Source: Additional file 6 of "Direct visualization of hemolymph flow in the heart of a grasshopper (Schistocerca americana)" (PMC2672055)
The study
The authors inject microbubbles into living male grasshoppers as high-contrast tracers and image the opaque abdomen with synchrotron x-ray phase-contrast video (25 keV). Hemolymph itself has almost no contrast against soft tissue. The heart is a dorsal tube surrounded by the pericardial sinus.

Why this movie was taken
It follows bubbles in and around the heart of the 5th abdominal segment. Single greyscale panel, side view, dorsal up, anterior to the right; no stain or colour marker. The field is about 1.3 x 0.9 mm. Round structures are mostly air bubbles (about 10-150 µm), but air sacs and tracheae are also visible by this method. The dorsal edge of the abdomen is near the top; diagonal lines at upper left are margins of the Kapton holding tube. The whole body can shift in the frame. Recorded at 30 frames per second; the printed clock runs from 16:48:48 to 16:48:51, but many file frames are duplicates, so playback may be slowed or repeated.

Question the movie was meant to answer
What paths do individual bubbles take in and around the heart, and what does this suggest about local hemolymph flow?

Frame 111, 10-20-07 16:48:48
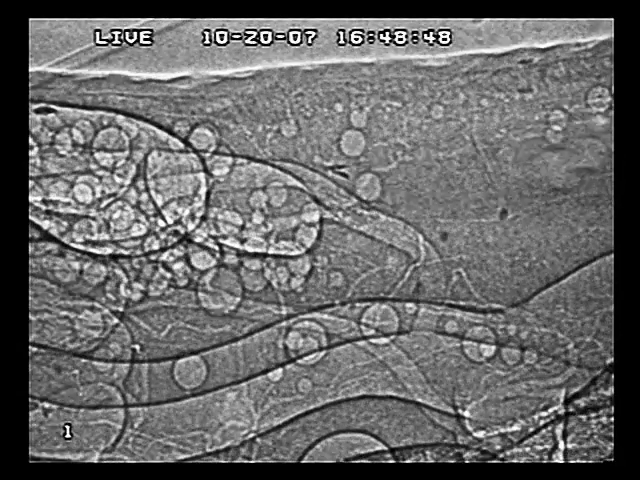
The system is the dorsal circulation of a living grasshopper's abdomen, where an open-ended tubular heart moves hemolymph beneath the back. In insects generally, the heart wall relaxes and draws hemolymph from the pericardial sinus through paired valved openings, the ostia. Muscle contraction then drives it along the tube, usually toward the head, and it returns through the body cavity. Abdominal pumping and air-sac volume changes can also push hemolymph. Because hemolymph barely differs from tissue in x-ray contrast, injected bubbles must report its path: a bubble carried along marks flow, while a stationary one may be trapped or in still fluid.

At this moment, bubbles of many sizes already occupy the region. Scattered, separate ones lie below the dorsal cuticle, where the heart and sinus should be, while dense clusters crowd posteriorly over and beneath large, sharply outlined chambers that are probably air sacs. The long, smooth-walled tube more ventrally is probably a large trachea. The heart wall itself cannot be traced confidently, and because the x-rays project all depths together, bubbles overlapping a structure need not be inside it. One frame cannot show heartbeat phase or flow; bubbles moving relative to fixed tissue, rather than with the whole body, will be the test.

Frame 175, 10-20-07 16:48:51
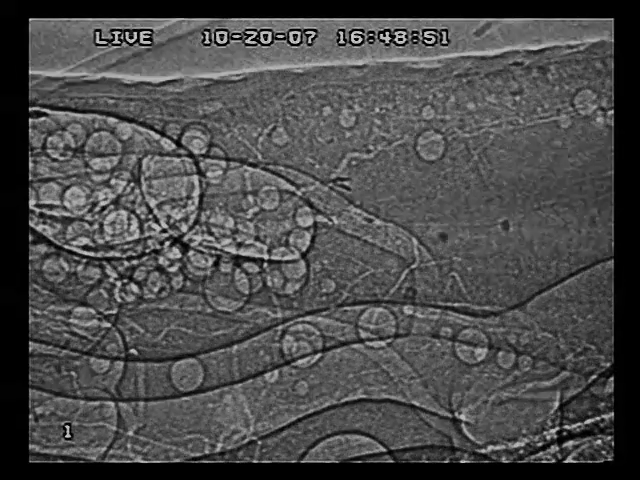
Hemolymph climbs from deep in the abdomen toward the back and then shoots toward the head, the kind of path expected if a bubble is drawn up to the heart and in through an ostium. One bubble, first seen over the lower margin of the ventral trachea, lingers there for about 0.4 s. It then climbs roughly 0.4 mm in 0.4 s relative to tissue, passing across the image of the air sacs. At the sacs' anterior shoulder it turns sharply and runs headward about 0.55 mm in 0.4 s, then slows and leaves the view. Another bubble emerges at the sacs' anterior strand and surges just ahead of it. No valve is visible, and depth is unknown.

The flow is pulsed. A fine strand beneath the dorsal route bows ventrally at the start and again about 1.2 s later, and the sharp turn coincides with the second bowing. This fits repeated widening of the heart or its diaphragm. Meanwhile a large dorsal bubble advances more steadily, about 0.4 mm in a second, and a later large one follows. The abdomen slides some 180 µm posteriorly and mostly returns, with most small dorsal and peritracheal bubbles riding along.

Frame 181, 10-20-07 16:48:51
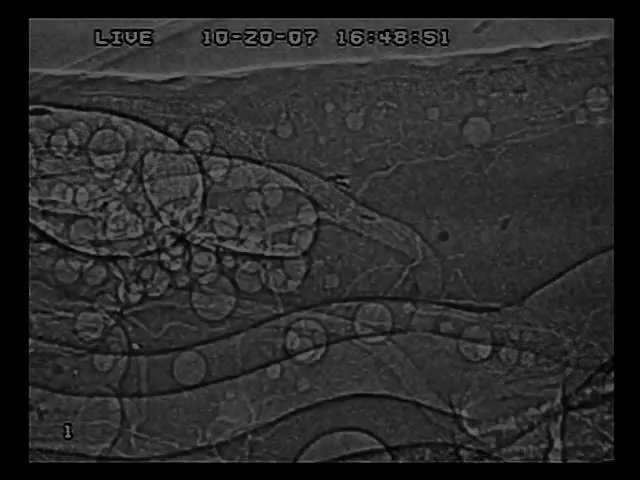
A new pulse of hemolymph surges toward the head along the dorsal path. A small bubble, blurred by its own speed, appears just anterior to the air sacs' shoulder and crosses about 0.4 mm in roughly 0.13 s, near 3 mm/s. It passes beneath the large bubble, which itself moves forward by about 0.1 mm, near 0.4 mm/s, and drifts slightly dorsally. Tissue shifts far less than either, so both report flow. Their different speeds suggest a fast core beside slower fluid, or separate depths such as heart and sinus.

The fine strand beneath the route, probably a trachea, again bows ventrally by about 40 µm while the cuticle hardly moves, roughly 1.2 s after its previous bowing. The large bubble ends up clearly dorsal to it. Such a recurrence fits the beating heart widening, or its dorsal diaphragm moving, better than a chance shift. Pumping at 0.92 Hz has been reported for the Schistocerca dorsal vessel, although other work found 2.1 Hz (PMC10036482). The heart wall remains unresolved, and most bubbles around the sacs and ventral trachea still move little.

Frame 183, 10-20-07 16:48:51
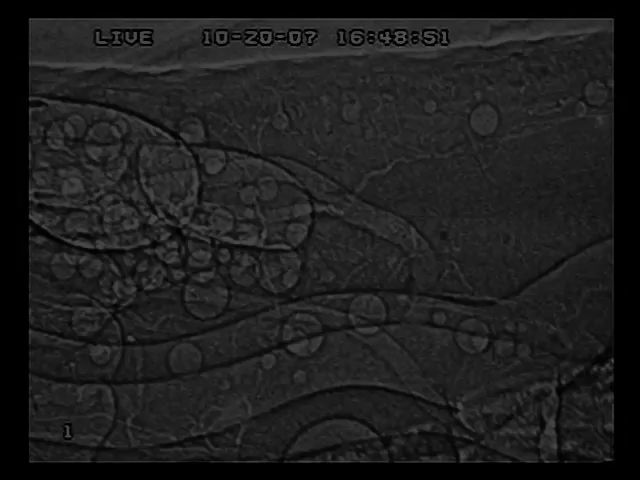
The abdomen lifts slightly toward the back and slides posteriorly while the large bubble in the dorsal path still gains ground toward the head. Cuticle, air sacs, ventral trachea and most bubbles around them shift together by roughly 10-20 µm, as a whole-body or ventilatory movement would produce. Against that backward-moving tissue, the large bubble advances about 25 µm and drifts dorsally by perhaps 10 µm. Its forward motion is therefore local flow, most simply hemolymph moving in or beside the heart. The step is smaller only because less time has passed; at about 0.4 mm/s relative to tissue, the pace is much as before.

The fine strand below the path rises with its surroundings but lags by several micrometres, so relative to the sacs it stays bowed and even deepens slightly. Heart widening or a lowered diaphragm thus remains plausible. The air sacs keep much the same outline, giving no sign that a large volume change is driving this step. Smaller dorsal bubbles still ride with the tissue, suggesting that flow is confined to a narrow channel.

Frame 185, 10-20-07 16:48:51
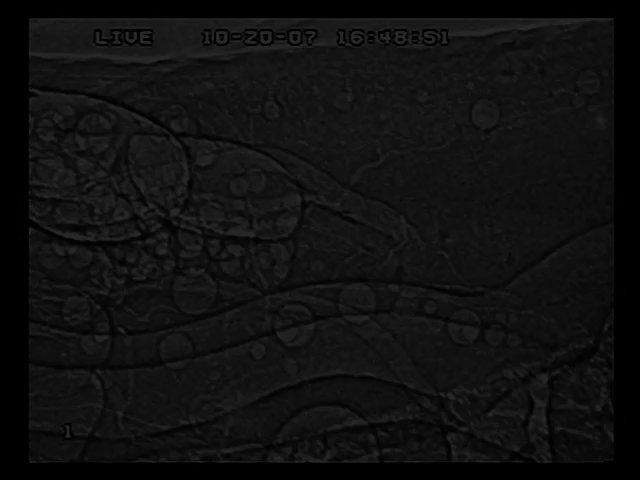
The abdomen makes a further, larger movement, carrying its tissues about 15-25 µm posteriorly and about 20 µm toward the back. Cuticle, air sacs, ventral trachea and most bubbles move together, and the sacs keep their outline, so this is probably a body or ventilatory movement rather than local sac inflation.

The large dorsal bubble does not follow. It holds its place along the body axis and rises only about half as far, so relative to tissue it slips roughly 20 µm toward the head and about 10 µm ventrally, closer to the fine strand. Its earlier dorsal drift has therefore reversed, while the strand itself stays bowed and deepens very little. If the bow reports heart widening, that widening is now nearly complete and being held.

Smaller bubbles at similar height ride with the tissue, so forward hemolymph flow in or beside the heart remains likely. However, this step alone could also be a loosely held bubble lagging behind the moving body, or shear between tissues at different depths. No heart-wall contraction is visible.

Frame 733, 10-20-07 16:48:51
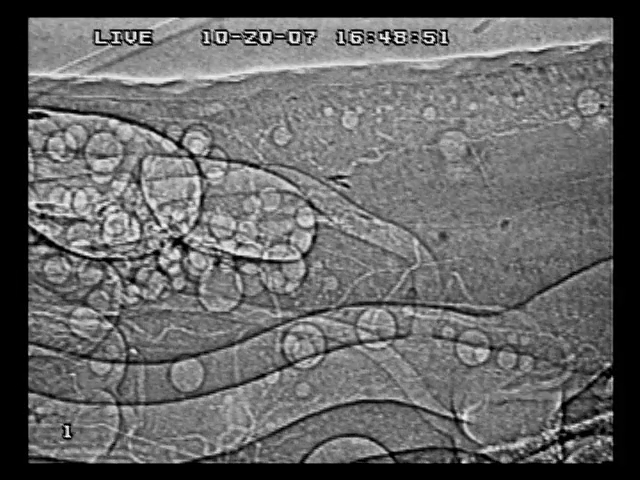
No new physiology unfolds here: the same three seconds of circulation are shown again, first at normal speed and then slowed about threefold, with one bubble marked by the authors. The abdomen's apparent shift of about 40-60 µm ventrally and 25 µm headward, and the large bubble's more posterior place, simply return us to a moment roughly a quarter of a second earlier. They are not backward hemolymph flow.

The marked bubble confirms the deep-to-dorsal route. It starts over the ventral trachea's lower margin, climbs in the image across the air sacs, turns headward at their anterior shoulder and runs forward at about 1.4 mm/s before slowing near the edge. The turn comes just as the fine strand begins to bow ventrally. Insect alary muscles and the dorsal diaphragm have been proposed to control inflow through the ostia as the heart relaxes (PMC10822924), so entry during widening is a reasonable reading of what the authors title a possible ostium entrance. No ostium is seen, and a bubble rising outside the heart could project similarly.

The large bubble beneath the sacs rocks ventrally and posteriorly, then back, in step with the strand. It is therefore displaced by each pulse rather than carried along.

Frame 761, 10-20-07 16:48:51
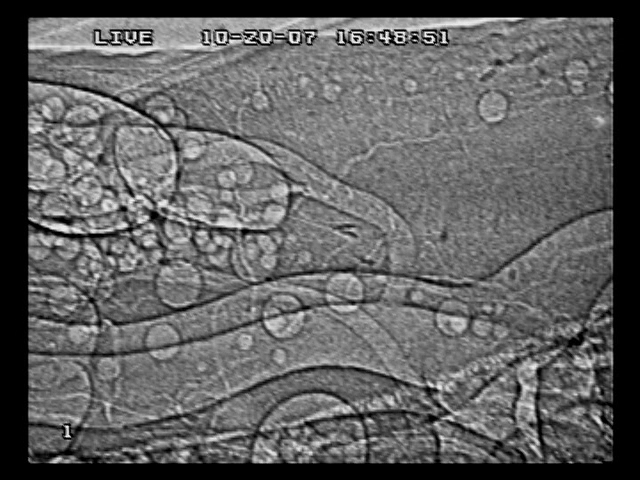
Within this slowed replay, hemolymph again carries bubbles toward the head in or beside the heart. The small fast bubble runs ahead and leaves at the anterior edge. The large bubble advances throughout, gaining about 145 µm in roughly 0.3 s of real time and drifting 20-25 µm dorsally relative to tissue. Cuticle, sacs and ventral trachea stay nearly still at first, then shift together posteriorly and dorsally, fastest at the end. The large bubble advances relative to that shift, so simple body movement cannot carry it forward.

Meanwhile, the fine strand bows about 50 µm ventrally relative to its surroundings. The large bubble beneath the sacs slips about 45 µm posteriorly and 50 µm ventrally, as it did with both earlier bowings. The sacs keep their outline, so an inner layer is probably being pushed down, perhaps by heart widening or dorsal diaphragm movement. Shear between depths would look similar, and the heart wall remains unresolved.

This is the third bowing of the recording, about 1.2 s after the second, seen again rather than an additional beat. The strand also bowed while the abdomen was returning headward, so its pulse is not simply the body movement.

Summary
In an insect's open circulation, the dorsal heart takes in hemolymph from the surrounding sinus through ostia, and contractions usually drive it toward the head. Here, bubbles stand in for hemolymph. At 16:48:48, bubbles were scattered beneath the dorsal cuticle and crowded around chambers that are probably air sacs. Between :48 and :51, the abdomen slid about 180 µm posteriorly and mostly returned. During this, one bubble left the ventral trachea's level, climbed about 0.4 mm dorsally across the image of the sacs in 0.4 s, turned sharply at their anterior shoulder and ran headward at about 1.4 mm/s. A large dorsal bubble advanced more steadily, about 0.4 mm in a second.

A fine strand beneath the dorsal route bowed ventrally three times, about 1.2 s apart, and fast bubbles surged headward with each bowing. In the third, within clock second :51, a small bubble reached about 3 mm/s while a large one moved at about 0.4 mm/s. Most small dorsal bubbles and those by the ventral trachea rode with the tissue. The rest of the file replays these seconds, at normal speed and then slowed about threefold, with the climbing bubble marked.

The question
The movie answers this partly. Bubbles take three kinds of path: a climb from deep in the abdomen to the back with a sharp headward turn, headward runs along a narrow dorsal route, and passive riding with the tissue. The first, between :49 and :50, fits hemolymph drawn toward the heart and entering through an ostium, then being carried forward inside it. The forward runs persist while the abdomen shifts posteriorly, so body movement alone cannot explain them. They come in pulses, suggesting flow driven by the heartbeat. The movie does not show the ostium, the heart wall or the depth of any bubble, so entry is inferred from the path. A bubble rising outside the heart could look similar. The replays add no independent beats.

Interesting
1. The fine strand, probably a trachea, bowed about 50 µm ventrally and recovered in a regular cycle near 0.86 per second, close to the 0.92 Hz reported earlier for the Schistocerca dorsal vessel, although 2.1 Hz has also been measured (PMC10036482). It bowed both with and without a backward abdominal shift, so heart widening or dorsal diaphragm movement is more likely than body movement. Confidence is moderate, since only three bowings are seen. Imaging from two angles while recording the heartbeat would test this.

2. The climbing bubble turned headward just as the strand began to bow, as if drawn in while the heart widened. The timing is clear, but one event cannot prove entry. Tracking many bubbles at known depths near the ostia would show whether turns favour this phase.

3. The large bubble beneath the sacs rocked about 50 µm ventrally and back with each bowing, although it had seemed trapped. Each pulse may therefore push deeper layers or hemolymph around the sacs without carrying it away. I am fairly sure of the motion, but unsure of its cause. Pressure recording with two-view imaging would separate tissue shear from fluid movement.

